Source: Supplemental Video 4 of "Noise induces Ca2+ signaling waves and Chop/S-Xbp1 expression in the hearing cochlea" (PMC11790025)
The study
The authors image live calcium in hair cells or supporting cells of neonatal and mature, hearing mouse cochleae, with and without prior exposure of the animal to loud noise, and measure stress-response (unfolded protein response) gene expression after the same noise exposures.

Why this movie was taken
It is part of the baseline description of the mature cochlea, without noise exposure and with no drug added. It shows an acute cochlear explant from an 8-week-old Sox2Cre-GCaMP6f mouse, apical turn (8-10 kHz region). The cytosolic calcium sensor GCaMP6f (green, brighter when calcium rises) is expressed in supporting cells. Single panel, line-scanning confocal optical section, 60x water-immersion objective. Labels: IS, inner sulcus; HC, hair-cell region; OS, outer sulcus. Successive images are 2 s apart; the printed clock runs from 0 to 196 s, taken from a 600-s recording. The file repeats each image several times. Scale bar 20 µm.

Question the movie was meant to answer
What, if any, spontaneous calcium activity occurs in supporting cells of the mature cochlea, in which regions, and does the tissue stay stable during recording?

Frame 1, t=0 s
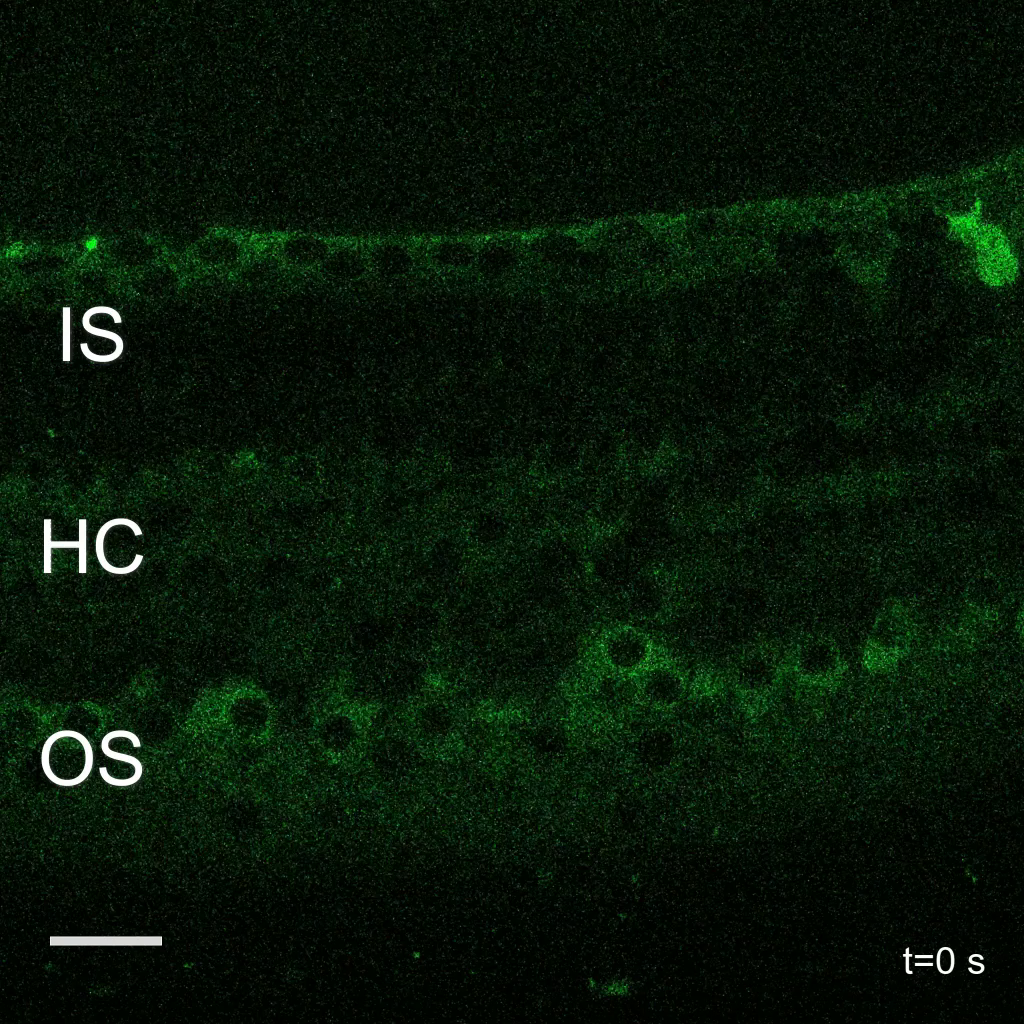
The mature organ of Corti is seen here as strips of supporting cells: inner sulcus cells on the medial side, the cells surrounding the hair cells, and laterally the outer sulcus region, where large rounded cells probably include Hensen's or Claudius cells. These cells support the hair cells mechanically, and their connexin gap junctions link them into a network that helps handle ions and metabolites. In neonatal cochleae, ATP released through connexin hemichannels activates P2Y receptors, and IP3 then releases calcium from the ER, producing waves that spread between cells. Those waves are prominent in Kölliker's organ, which remodels into the inner sulcus around hearing onset. The movie asks whether any such signalling persists at 8 weeks without stimulation.

At the start, most cells sit at low cytosolic calcium. GCaMP6f is dim, outlining cytoplasm around dark nuclei, which the sensor largely fails to enter. The weaker signal in the hair-cell region could reflect lower calcium, less sensor, or the plane of section. One inner sulcus cell is far brighter, its body filled with no dark nucleus visible. It may be in a calcium transient, or injured with sustained calcium overload; only its time course can help tell. One frame cannot show spontaneous activity.

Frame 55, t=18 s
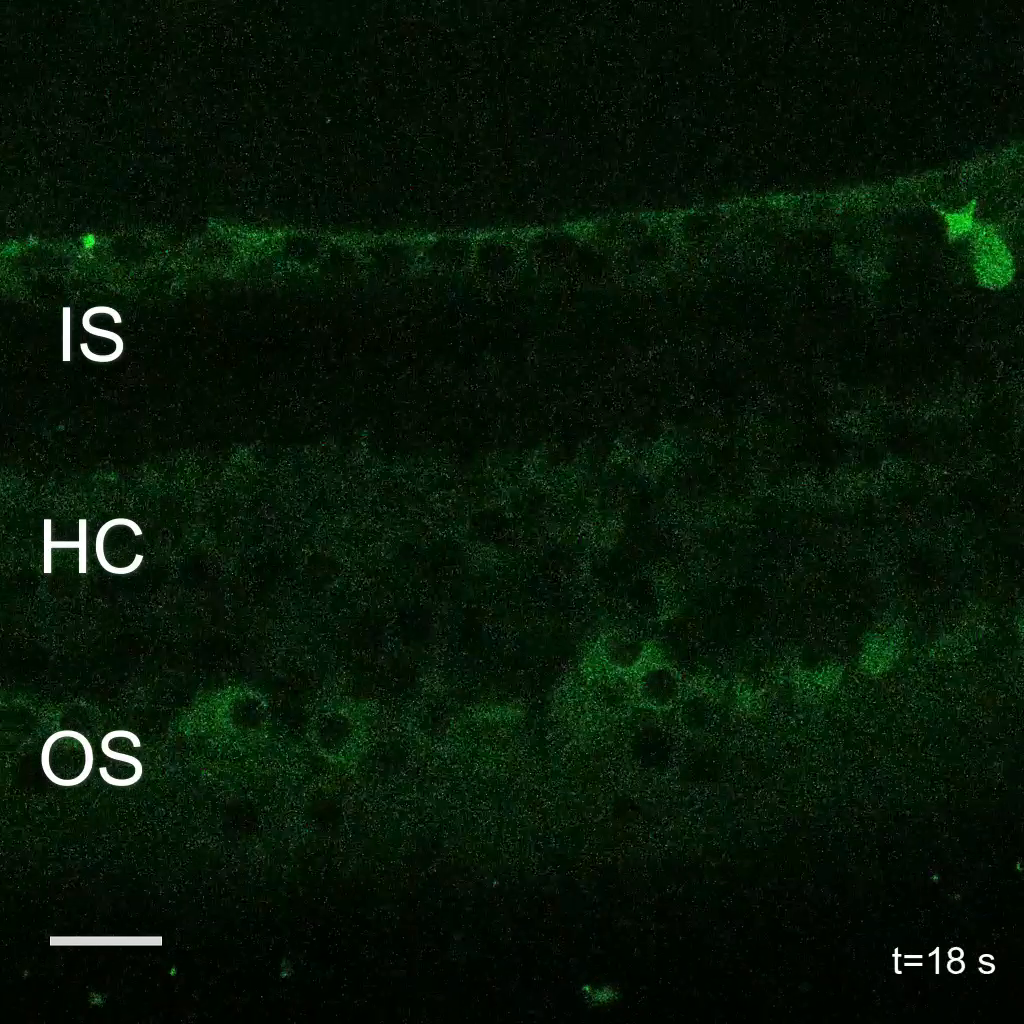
The supporting-cell network stays quiet over these 18 s: no rise in GCaMP6f signal spreads from cell to cell in the inner sulcus, around the hair cells or in the outer sulcus. Most cells therefore appear to be holding cytosolic calcium near rest, with any ATP release too weak or too rare to set off a visible wave. This is too short a window to exclude infrequent events.

The very bright inner sulcus cell stays bright throughout, with no clear rise or decay. That makes a brief transient less likely and favours sustained high calcium, perhaps from injury during dissection, or unusually high sensor content. The signal I called one cell now resolves into a star-shaped part beside an oval body, so it may be two cells, or one cell with a process.

Several outer sulcus cells lose or reveal their dark nuclei as the tissue shifts slightly in depth, so their small brightness changes are not evidence of calcium signalling.

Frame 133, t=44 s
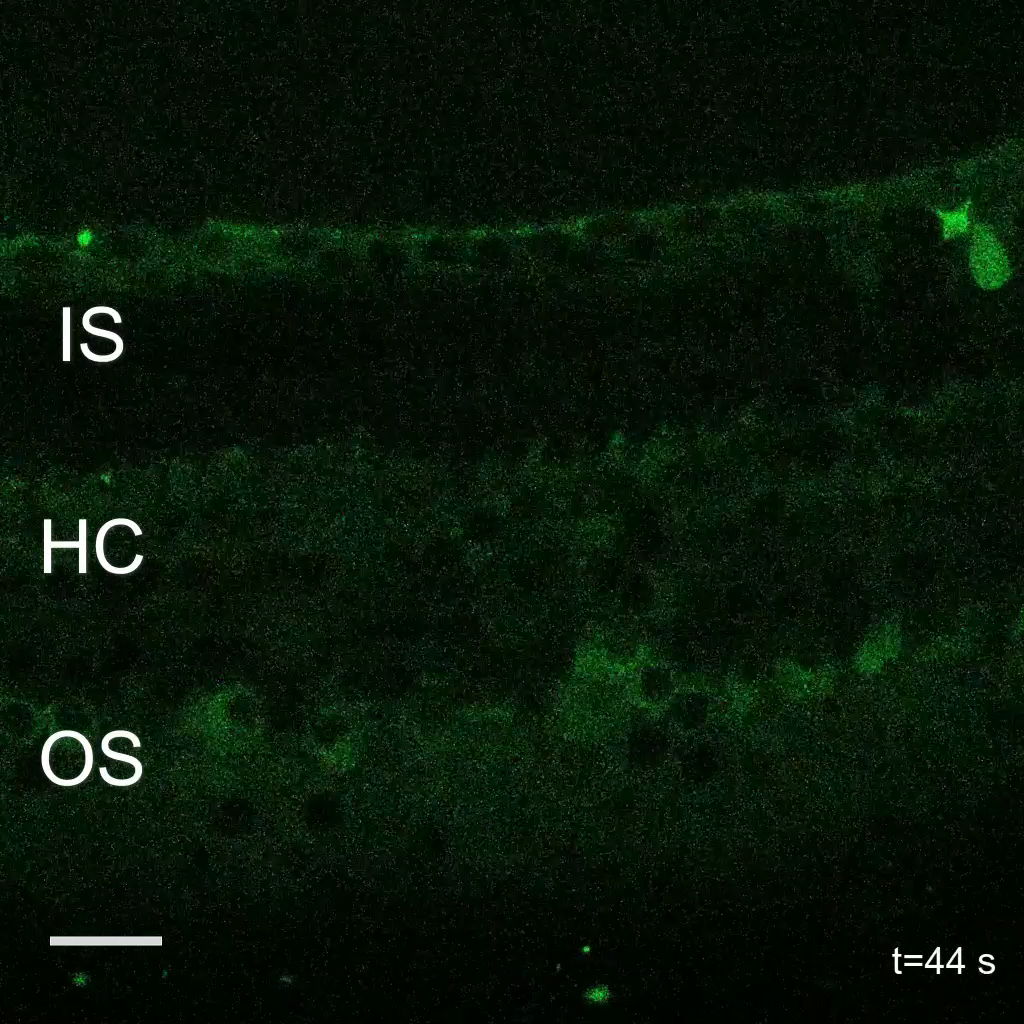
The supporting cells remain quiet for another 26 s. GCaMP6f signal neither spreads between cells nor clearly rises and falls within any one cell of the inner sulcus, hair-cell region or outer sulcus. In live pre-hearing mice, supporting-cell waves last about 2 s at half height, and longer in explants (PMC11695946). With images 2 s apart, a wave like those in this study's neonatal movie, where groups of cells brighten far above the noise, should have been seen here. Weak or very brief single-cell signals could still be lost in the dim, noisy hair-cell region.

The bright inner sulcus pair stays far above its neighbours, although its oval body has dimmed by about a tenth since 18 s. The ordinary inner sulcus cells dim by a similar fraction, while the lateral outer sulcus brightens slightly. That pattern fits bleaching and a slow change of depth better than the decay of a calcium transient in one cell, so sustained calcium load or high sensor content remains the better reading. Whatever the calcium level of this pair, it sets off no detectable response around it. If it is injured, high calcium may have closed its gap junctions, though this movie cannot test that.

Outer sulcus nuclei again appear and fade with slight tissue drift; the cell layout is otherwise preserved.

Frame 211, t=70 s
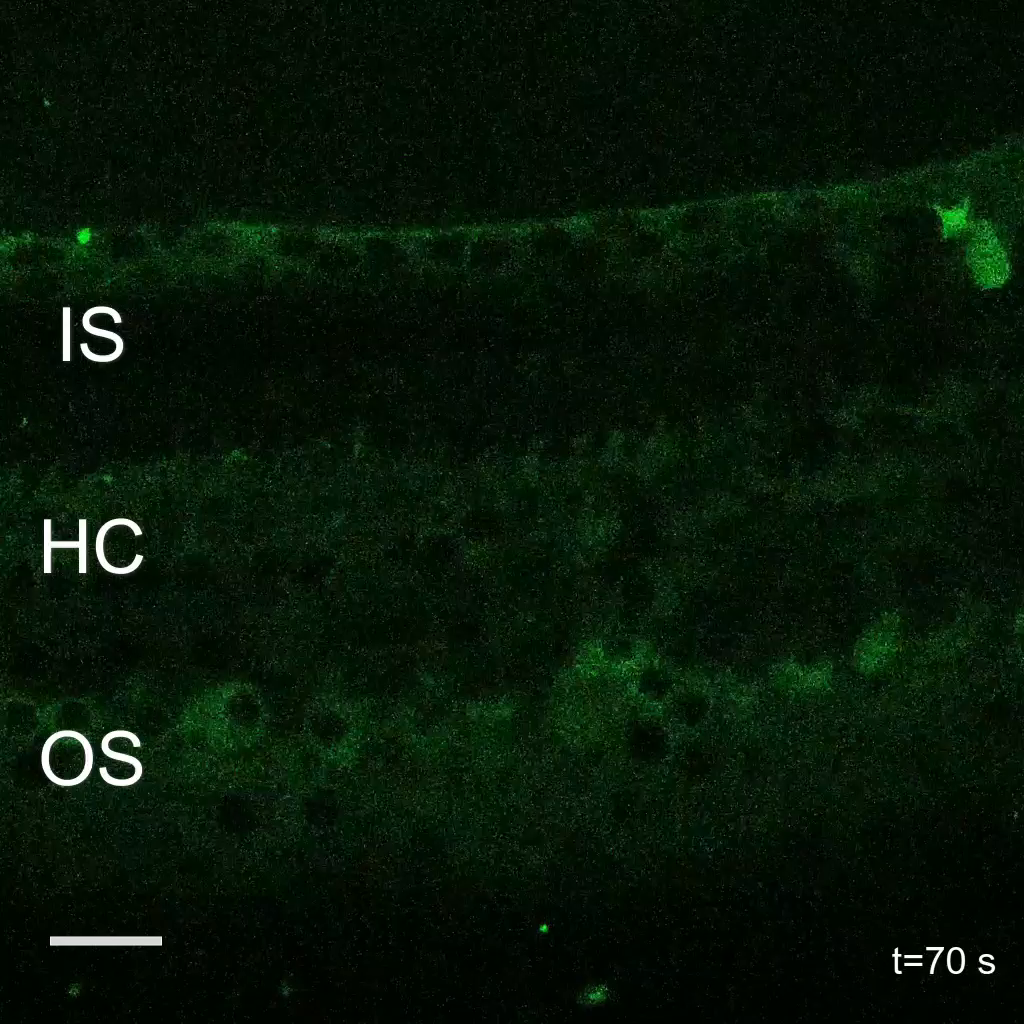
The supporting cells remain calcium-quiet for another 26 s: no GCaMP6f rise spreads between cells in any region, including the dim strip between the inner sulcus and hair cells. Quiet need not mean unresponsive. In other adult mouse explants, inner sulcus, pillar, Deiters' and Hensen's cells all raise calcium when ATP is applied (PMC6312409). ATP responses and P2Y expression in the inner sulcus do fall after hearing onset, however (PMC10952729), so both scarce ATP release and weaker receptors could keep this network silent. Without a stimulus, this movie cannot separate the two. Those adult explants also developed slow, ATP-independent waves, but only about once every 10 min and hours after dissection, so 70 s of quiet does not contradict them.

The same few outer sulcus cells stay brighter than their neighbours, so their difference is a steady one, probably in sensor content or resting calcium, rather than asynchronous transients. The oval body of the bright inner sulcus pair, which had dimmed earlier, now keeps nearly the same level as at 44 s. Around 62 to 68 s several outer sulcus nuclei sharpen together as the section moves slightly in depth, but the cells keep their positions, with no visible swelling or detachment.

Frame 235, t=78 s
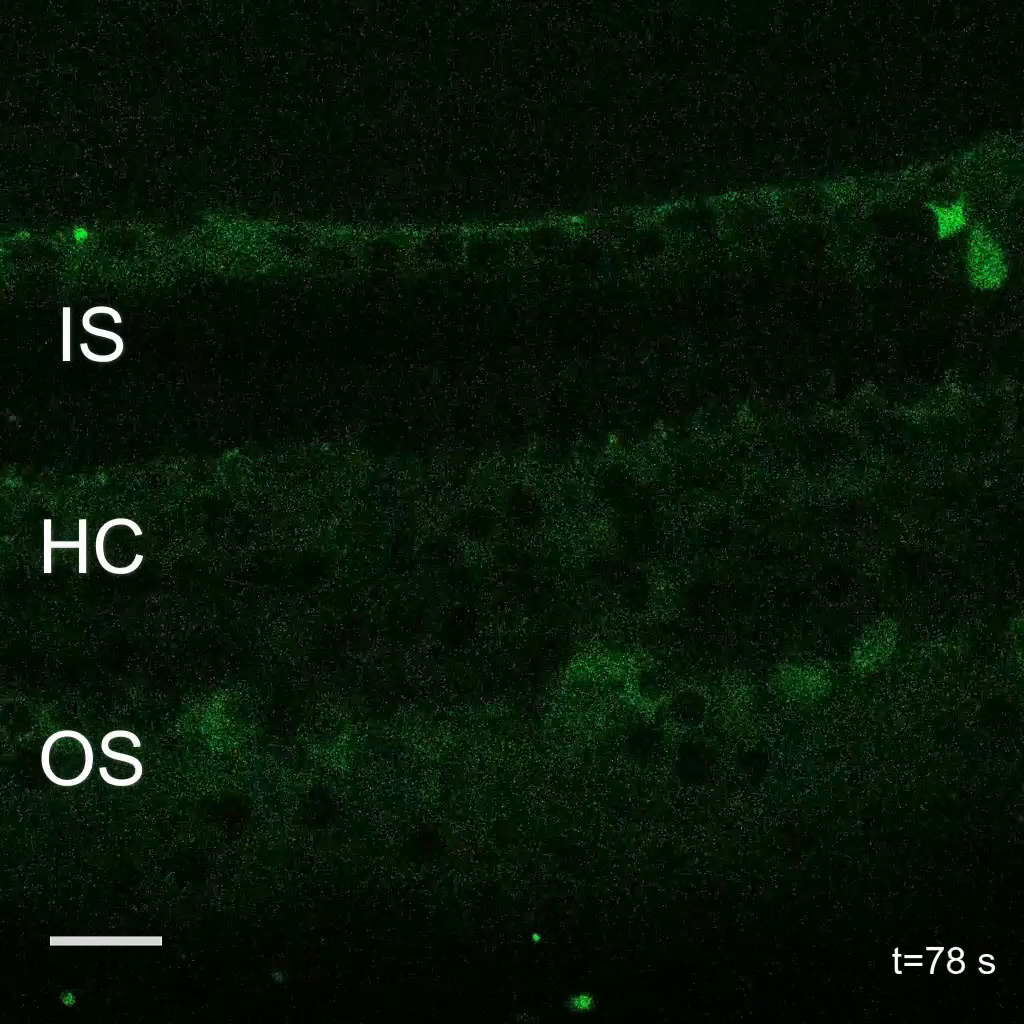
The supporting cells stay calcium-quiet for another 8 s: GCaMP6f signal does not spread between cells, so cytosolic calcium appears to be held near rest. An interval this short adds little to the 70 s already seen.

What changes is the depth being sampled. Several outer sulcus nuclei leave the section while others come into it further along the row, with no matching calcium rise. At the same time, small peaks along the medial edge of the hair-cell region sharpen, some about 9 µm apart. That is close to inner hair cell spacing, so these are probably inner border or phalangeal cells packed around the inner hair cells, sharpened by focus rather than by signalling. A faint curved profile on the same edge, lateral to the bright inner sulcus pair, also strengthens between 70 and 78 s. Because it does so as the distant nuclei shift, movement into the section is the likelier cause.

The star-shaped part of the bright pair keeps its level, but the oval body dims and a dark gap now separates the two. A loss confined to the oval body and to its junction with the star fits the section sliding toward its edge. Two cells now seem likelier, though they could still join outside this plane.

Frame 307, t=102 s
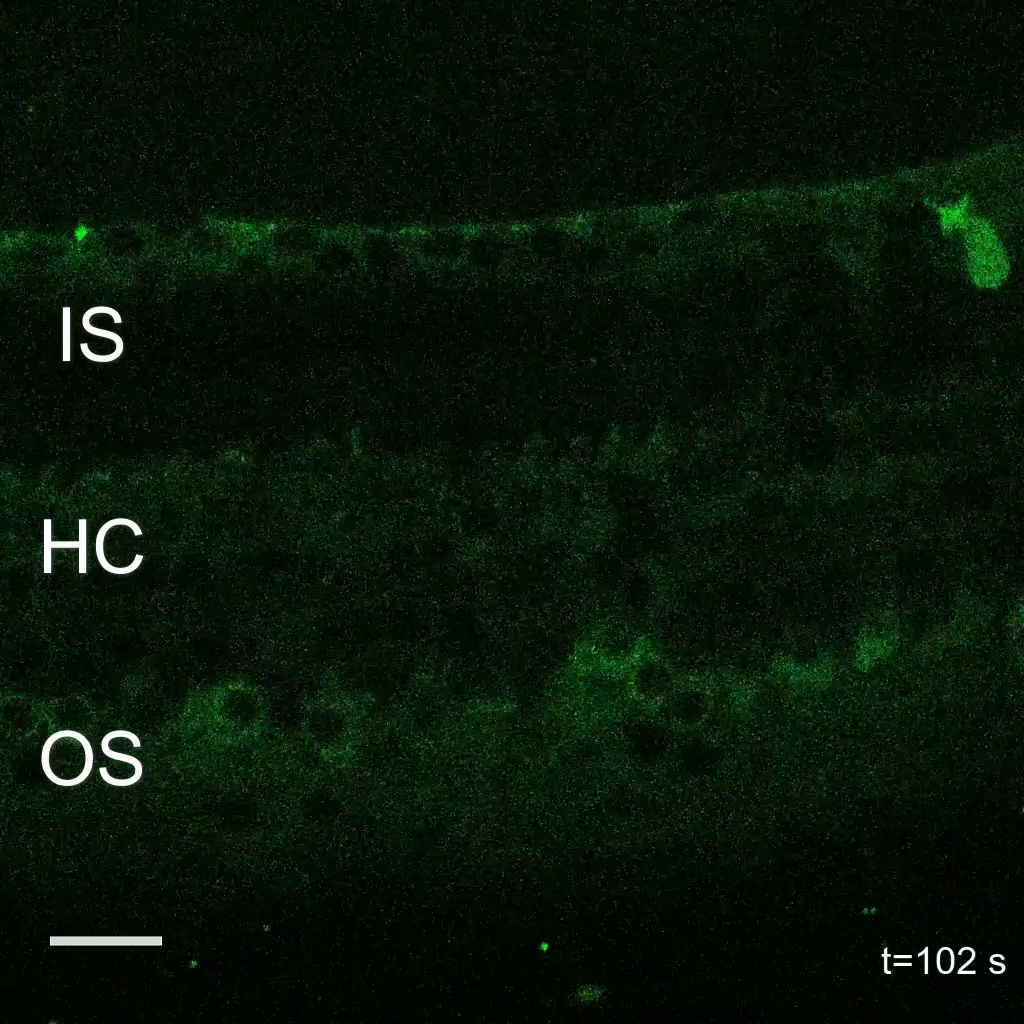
The supporting cells stay calcium-quiet for another 24 s, making 102 s with no GCaMP6f wave. Along the medial edge of the hair-cell region, the faint curved profile peaks at about 80 s, weakens, returns at about 88 to 90 s and is lost by 102 s, as outer sulcus nuclei sharpen. Its comings and goings follow the changing appearance of cells far away, which fits the section sliding back and forth through a tilted epithelium better than local calcium rises and falls.

The drift helps in judging cell condition. Two of the brighter outer sulcus cells now show cytoplasm ringing a dark nucleus, so they still exclude the sensor, as expected of intact cells. The oval inner sulcus body, about 7 by 12 µm, is large enough to show such a nucleus, yet stays filled at each depth sampled. In injured neurons, calcium overload lets GCaMP enter the nucleus and gives cells this filled look (PMC11232372), so this one is probably abnormal.

The star-shaped part and oval body now touch, so the earlier gap depended on depth and no longer favours two cells over one.

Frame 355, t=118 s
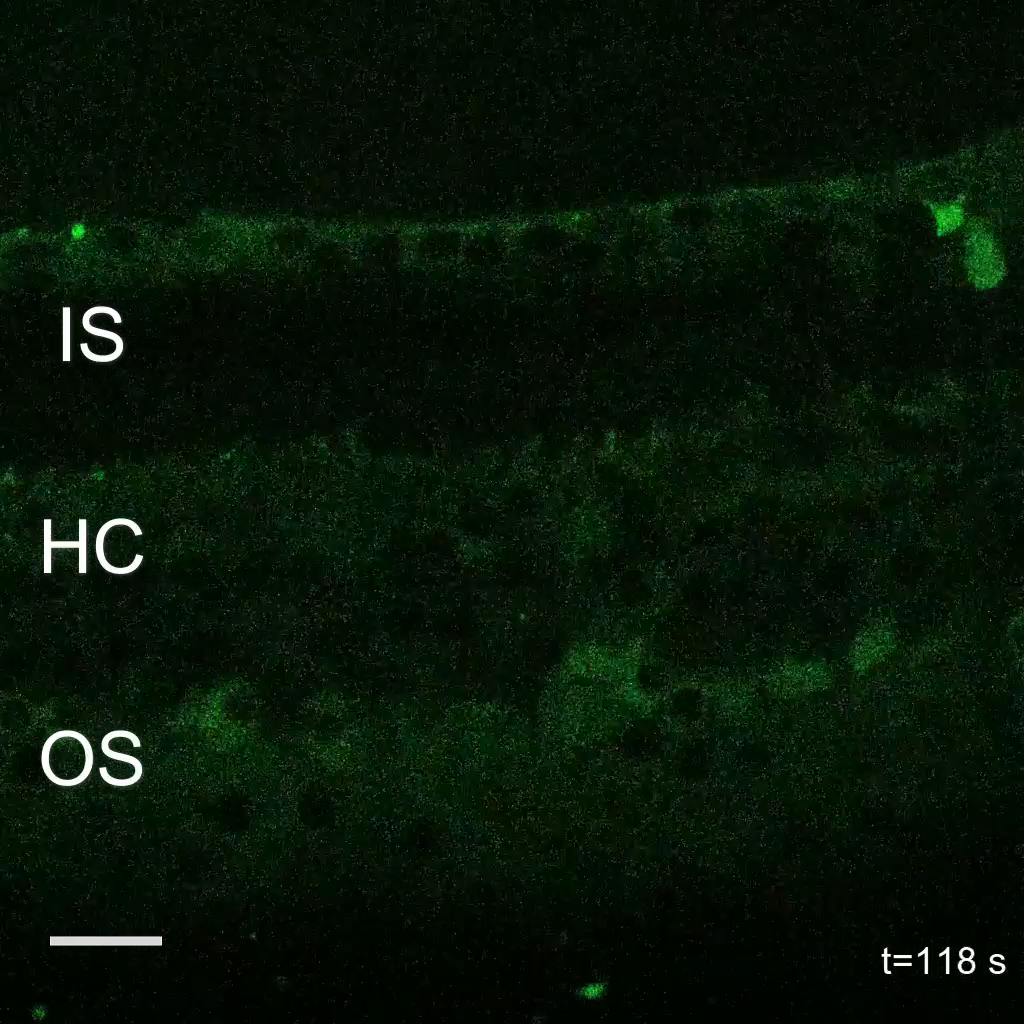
The supporting cells stay calcium-quiet for another 16 s, 118 s in all, with no GCaMP6f wave and no rise and decay within a cell that stands apart from depth changes. The faint signal along the medial edge of the hair-cell region, which had faded at one end, returns within seconds as several outer sulcus nuclei blur or leave the section. This reversal supports tissue movement through a tilted plane over a local calcium fall and recovery.

Inner sulcus cells still show a clear row of dark nuclei, many roughly 9 µm apart, so these cells exclude the sensor and look intact. That argues that whatever affects the bright pair has not spread along the row. Its oval body separates again from the star-shaped part, as it does at some depths, and has lost over a quarter of its signal since the start. The ordinary inner sulcus cells have dimmed by about a third over the same time, so this slow loss is probably bleaching plus depth change and does not show calcium recovering in that cell.

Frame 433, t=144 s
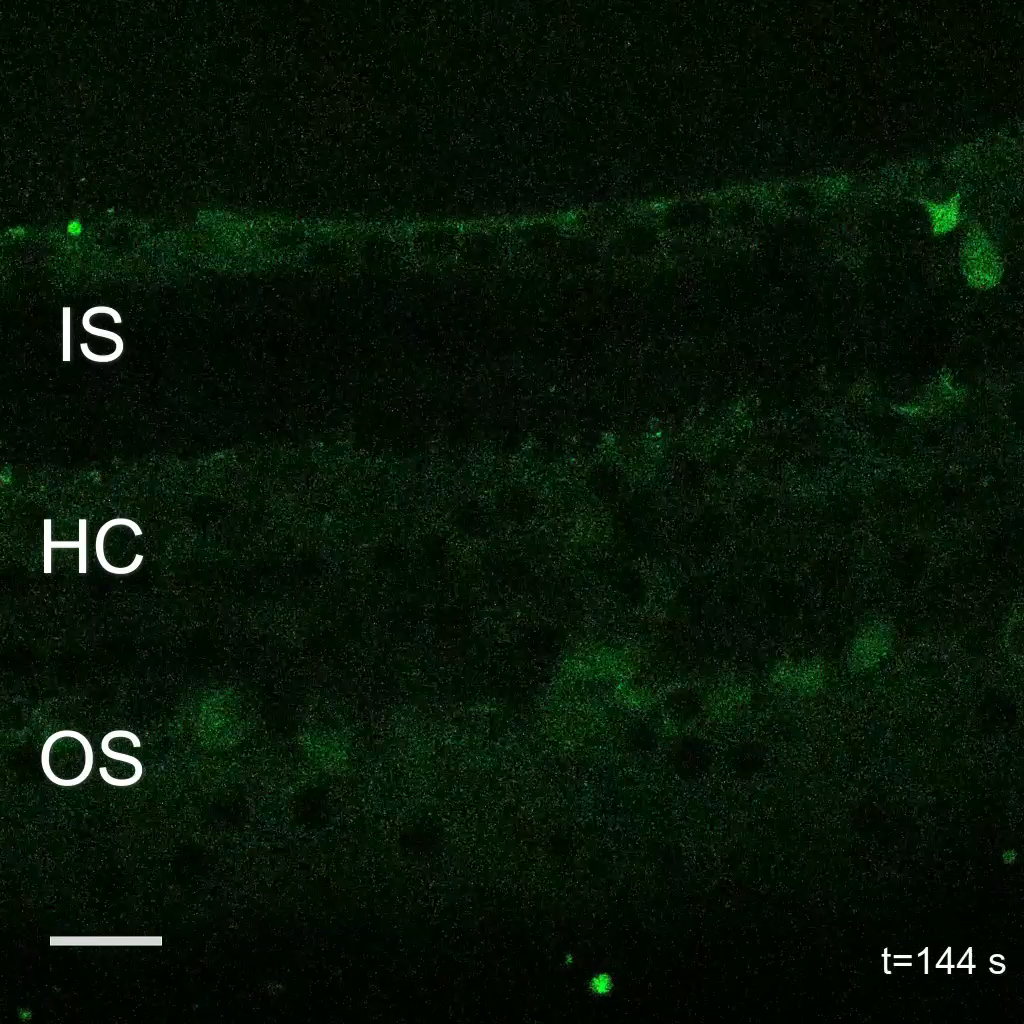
The supporting cells still show no spreading calcium wave after 144 s. The one candidate for a local event is at the medial edge of the hair-cell region, where the curved profile, about 13 µm long and probably part of an inner border or phalangeal cell, brightens from about 136 s and by 144 s is stronger than at any earlier time. It was faintly present near 80, 88 and 120 s and faded around 130 s before returning sharper, and the GCaMP6f signal does not pass to its neighbours.

Over the same seconds, an outer sulcus cell that had cytoplasm curving around a dark nucleus becomes a filled disc, as expected if the section has left its nucleus. The simplest reading is therefore that movement in depth brought a thin cytoplasmic fold into the plane. A small calcium rise confined to one cell remains possible; if it were one, the signal should fall again without matching nuclear changes elsewhere.

The oval body of the bright inner sulcus pair shrinks and dims as the section moves, while its star-shaped part stays bright, and nearby cells still exclude the sensor from their nuclei.

